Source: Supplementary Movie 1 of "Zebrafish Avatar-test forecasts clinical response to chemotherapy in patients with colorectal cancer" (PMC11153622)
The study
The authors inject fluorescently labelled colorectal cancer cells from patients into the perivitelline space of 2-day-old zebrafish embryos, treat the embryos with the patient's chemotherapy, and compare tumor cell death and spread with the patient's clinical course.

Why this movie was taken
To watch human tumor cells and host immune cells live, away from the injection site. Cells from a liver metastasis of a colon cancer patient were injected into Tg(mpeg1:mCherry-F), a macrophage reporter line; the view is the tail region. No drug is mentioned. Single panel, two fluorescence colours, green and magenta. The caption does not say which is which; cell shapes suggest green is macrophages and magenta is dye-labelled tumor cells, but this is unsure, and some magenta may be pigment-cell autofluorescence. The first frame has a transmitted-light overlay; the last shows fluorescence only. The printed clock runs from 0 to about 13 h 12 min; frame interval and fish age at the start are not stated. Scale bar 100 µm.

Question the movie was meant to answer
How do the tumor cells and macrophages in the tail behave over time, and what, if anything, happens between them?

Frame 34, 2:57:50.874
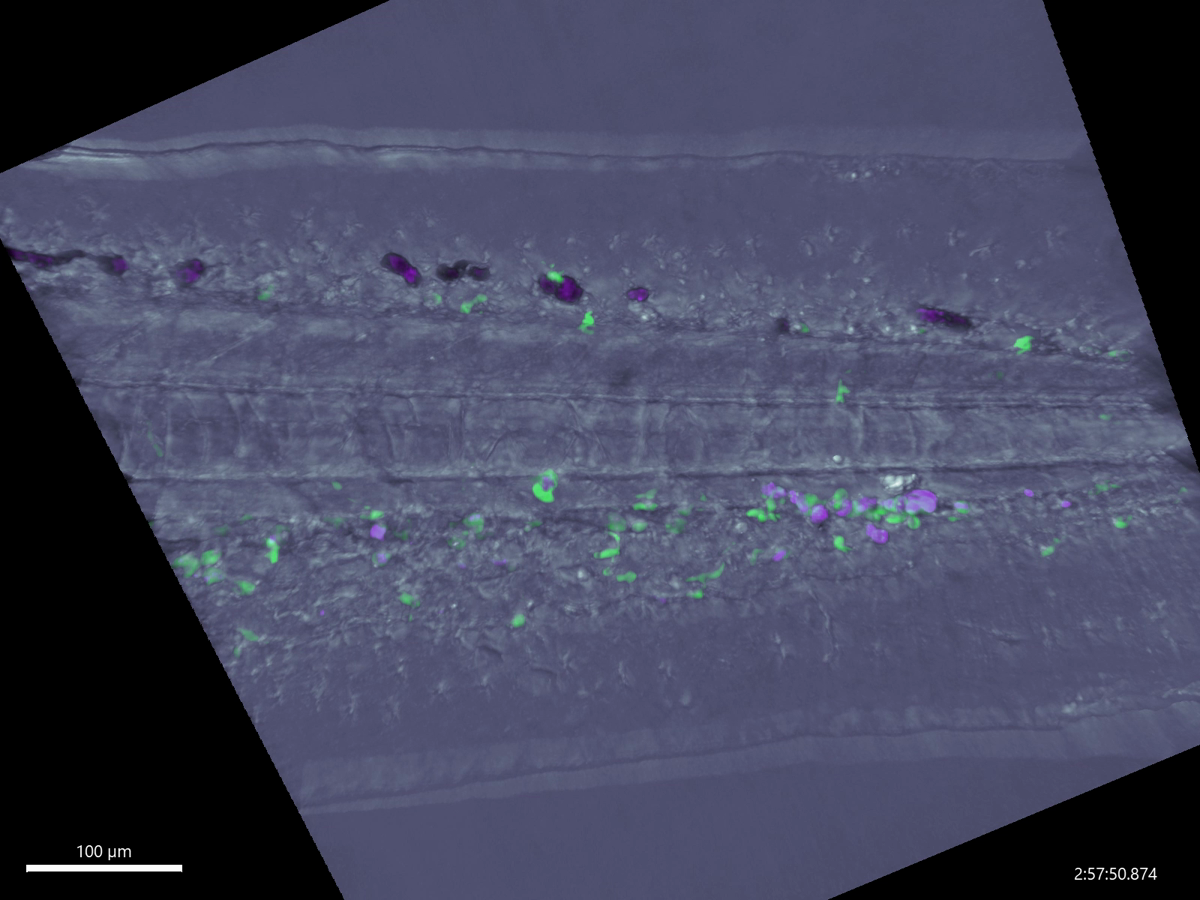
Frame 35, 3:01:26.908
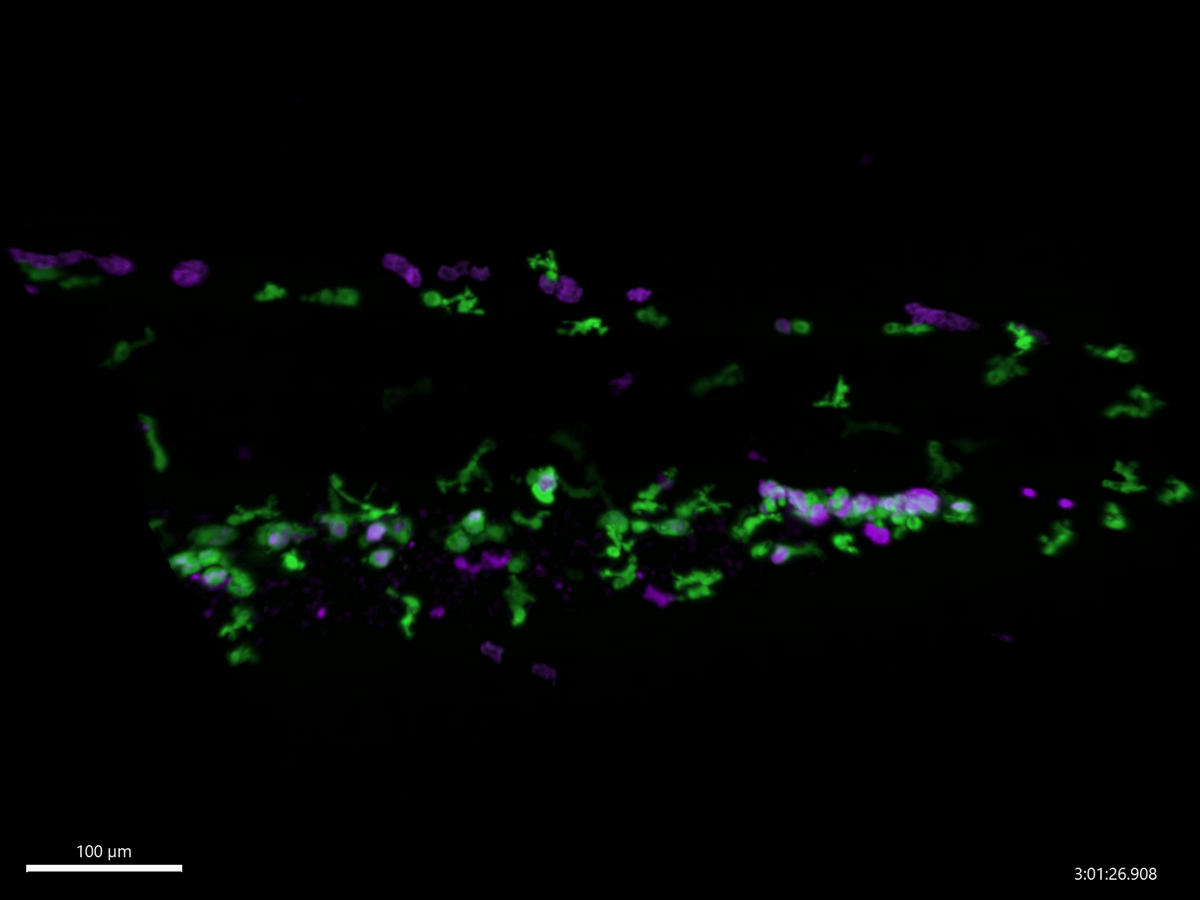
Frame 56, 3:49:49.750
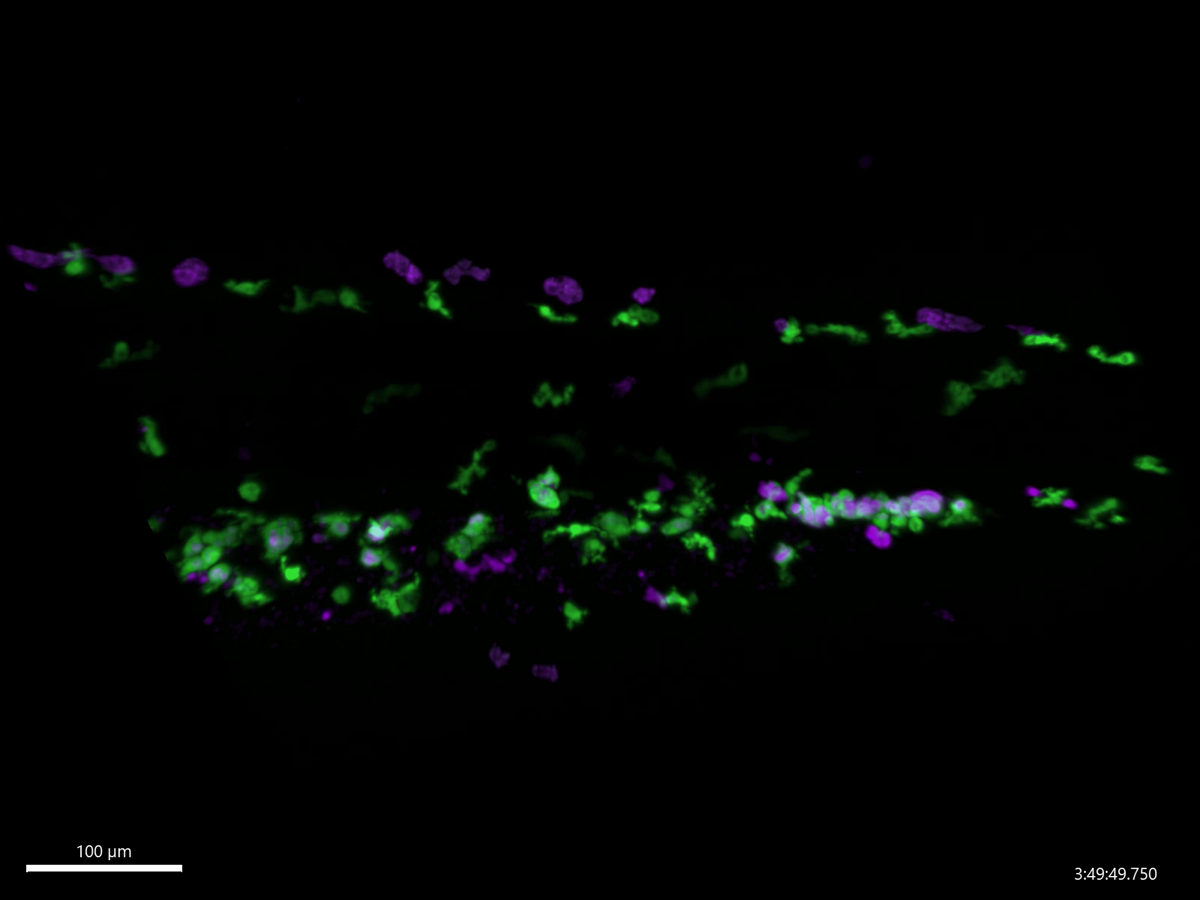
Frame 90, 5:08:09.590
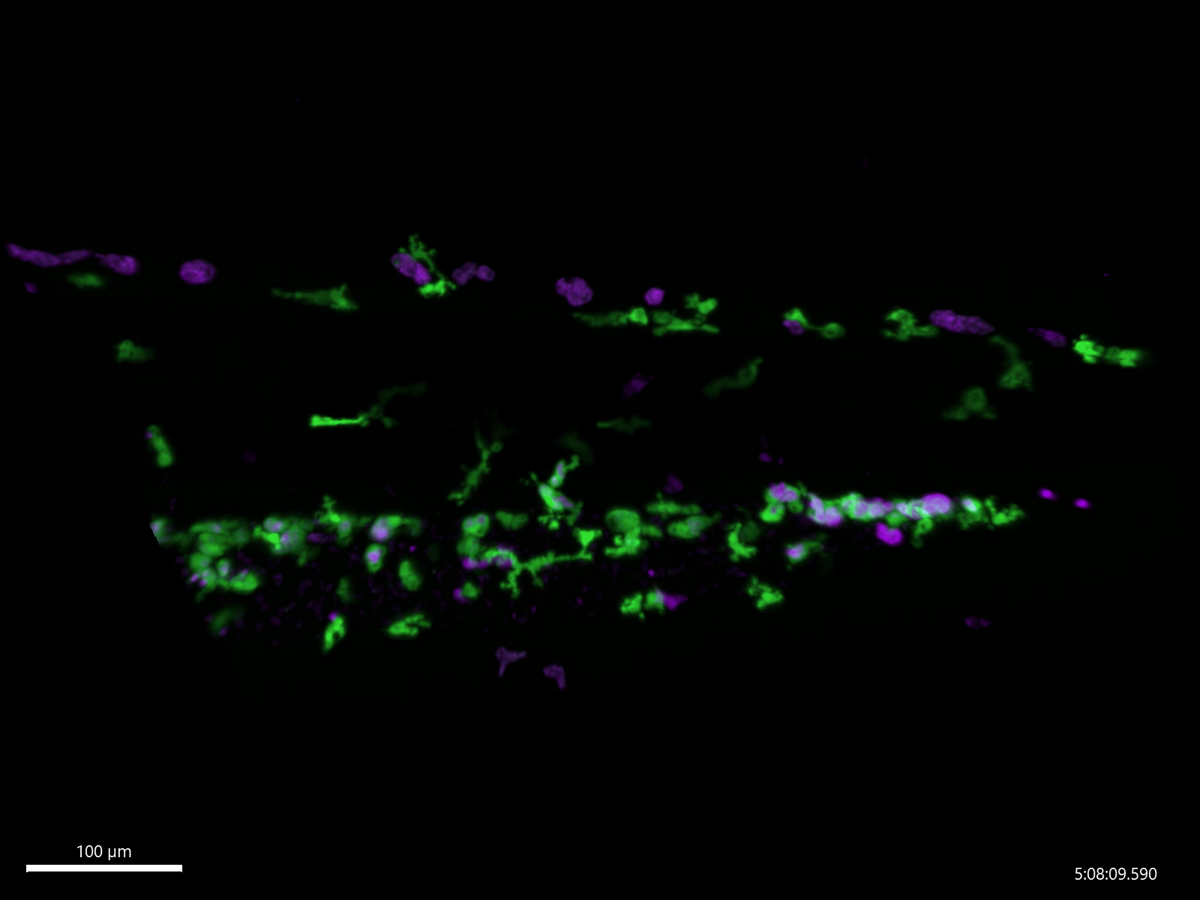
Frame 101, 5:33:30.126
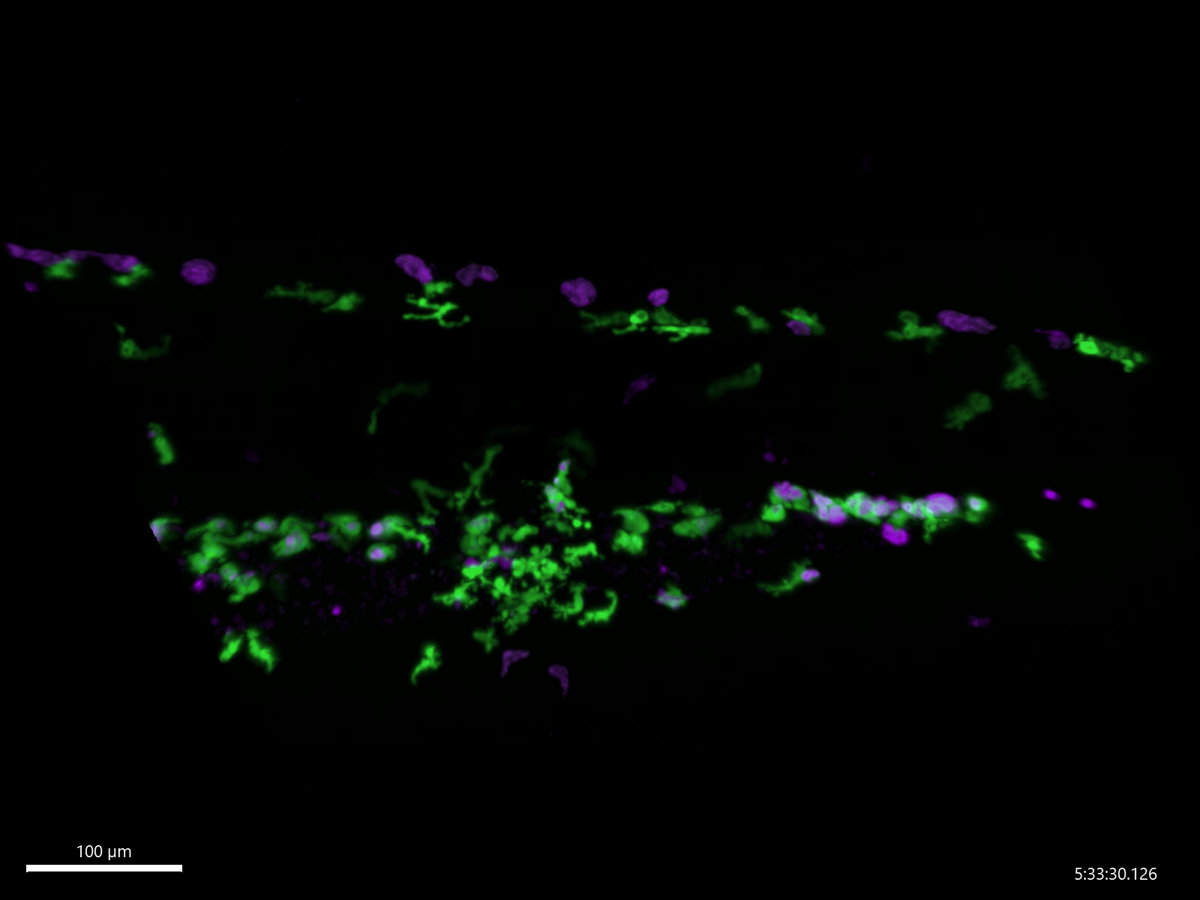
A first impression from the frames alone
One tumour cell is ringed, divided between macrophage bodies, and a piece of its dye then travels about 100 µm. Seen: a macrophage reaches the cell at 0:59 and rings it by 3 h. The dye divides in two by 3:24 and is in three or more pieces in separate bodies by 5:08. One piece moves tailward and lies in a small macrophage by 9:12. Known: phagocytes can share a corpse. Inference: macrophages partition a human tumour cell and redistribute its label, so dye-positive spots away from the graft need not be disseminated living tumour cells. This matters for assays that count dye-positive cells as metastases.

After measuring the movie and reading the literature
Ringed cancer cell breaks up; one piece travels
In one zebrafish tail, one dye-labelled human cancer cell was surrounded by what look like two macrophages and its dye split into several pieces, one of which moved about 120 µm, with macrophage signal clearly moving with it only for the last half of the trip.

The main limit first. The first reader's idea that a macrophage carries the dye away was tested, and it holds only for the end of the journey. I compared the green signal at the moving piece with the green at the same place when the piece was elsewhere. A motile labelled object used as control carried clear green of its own (mean excess 86). The piece did not for its first 62 µm, and did for most of its last 56 µm. No death, acid or human-specific marker exists here, so cause and mechanism are untested.

What is seen is one event in one fish. A lone dye-labelled cell sits under the notochord. A green cell reaches it at 0:59, and a second, dimmer one comes from the other side just after two hours; together they form the ring. This corrects the account of a single macrophage. Only after ringing does the dye split, into two pieces with a green line between them, then three or four. Summed dye varies by about 15% but does not climb or collapse, as expected if one cell is being divided. At about 6:35 a piece with roughly 31% of the remaining dye leaves. It ends about 121 µm away at 9:17, overlapping a small motile green cell, then is lost. A few hops of 9-17 µm are the weakest links in its identity.

It is not common in this movie. Of eight dye objects with green around most of their rim and followed to frame 115, one clearly split, and one more possibly. Nothing here says how often distant dye-positive spots arise this way.

The source paper already covers the broader message. The authors say some cells in this very movie are phagocytosed and cleared, and that phagocytes stained by debris can give false-positive micrometastases, so they check with a human mitochondria stain. Supplementary Figure 2 shows dye with macrophages as stills. They do not describe the splitting or the journey.

The nearest published case I opened is zebrafish microglia that engulf human HT1080 cells, after which several contain fragments. Several macrophages clearing one fragmenting corpse is known in Drosophila, and labelled debris inflating zebrafish xenograft counts is known. What is left is a watched sequence for one patient-derived cell, with a tracked piece.

My judgement: the observation is real. Break-up of one cell between two macrophages is likely; delivery by a single macrophage is not shown. It is a new example of known biology, of modest interest.

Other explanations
1) The cell fragments by its own death programme and the fragments move partly free before a macrophage collects one. For: no green of its own on the piece at frames 129-182; weak ring at frames 142-146. Against: splitting began only after ringing, with a green line between halves. About 35% for a free piece in the first part; this is compatible with the best account of the splitting.
2) Carriage in a dim macrophage throughout. For: ring coverage above 0.6 in 48 of 54 unique frames, but the plexus is full of green, so this is weak. Against: a check. About 20%.
3) Nibbling of a live tumour cell, or tumour cell division. For: no death marker. Against: ends in several small unequal pieces with no intact cell left. About 5%.
4) The travelling piece is a separate pre-existing object. Against: it detaches from the cluster, the cluster loses matching dye (22,951 to 16,198 as it leaves the box), and it is alone in its path at frames 186-193. Weak links: hops of 9-17 µm at frames 152-153, 189-191 and 192-195. About 7%.
5) Artefact (overlay change at frame 35, duplicated frames, bleed-through). The overlay change precedes splitting, duplicates only repeat positions, and most bright green cells show no residual magenta. Below 3%.

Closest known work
Nearest, opened: PMC5124743. Zebrafish microglia engulf xenografted human HT1080 cells and several microglia then contain fragments. Same kind of event; differs in brain, cell line, and no piece tracked over distance.
Nearest for sharing, opened: PMC7612538. In Drosophila embryos multiple macrophages are often required to clear a single fragmenting corpse, while staying motile.
Also opened: PMC7411039, a host cell encloses a breast cancer cell over about 6 h in zebrafish; PMC10353338, dye transfer and labelled debris inflate zebrafish xenograft measurements; PMC9524573, macrophages in the same caudal tissue take pieces of or engulf blood stem cells; PMC7895829, phagocytic clearance of colorectal cells in zebrafish.
Left as new: one directly watched sequence for a patient-derived cell, with a followed piece of dye and its distance.

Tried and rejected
Rejected: a single macrophage forming the ring (a second body arrives). Rejected: carriage in a macrophage for the whole trip as a shown fact. The hop correlation test (0 of 18) was given little weight because its control found only 7 of 19. Ring coverage was given little weight because the plexus is full of green. Rejected as a normaliser: the dim magenta object near (690,485), whose thresholded signal rises from zero and later falls. The first tracker locked on the parent cluster, and the a check track jumped to a dim static neighbour at frame 194; both replaced using checks. A check's track of another labelled cell has mislinks and does not count as a repeat. Rejected: the large bright cell at frames 187-193 as the piece (both visible together). Nine literature searches found no identical event.

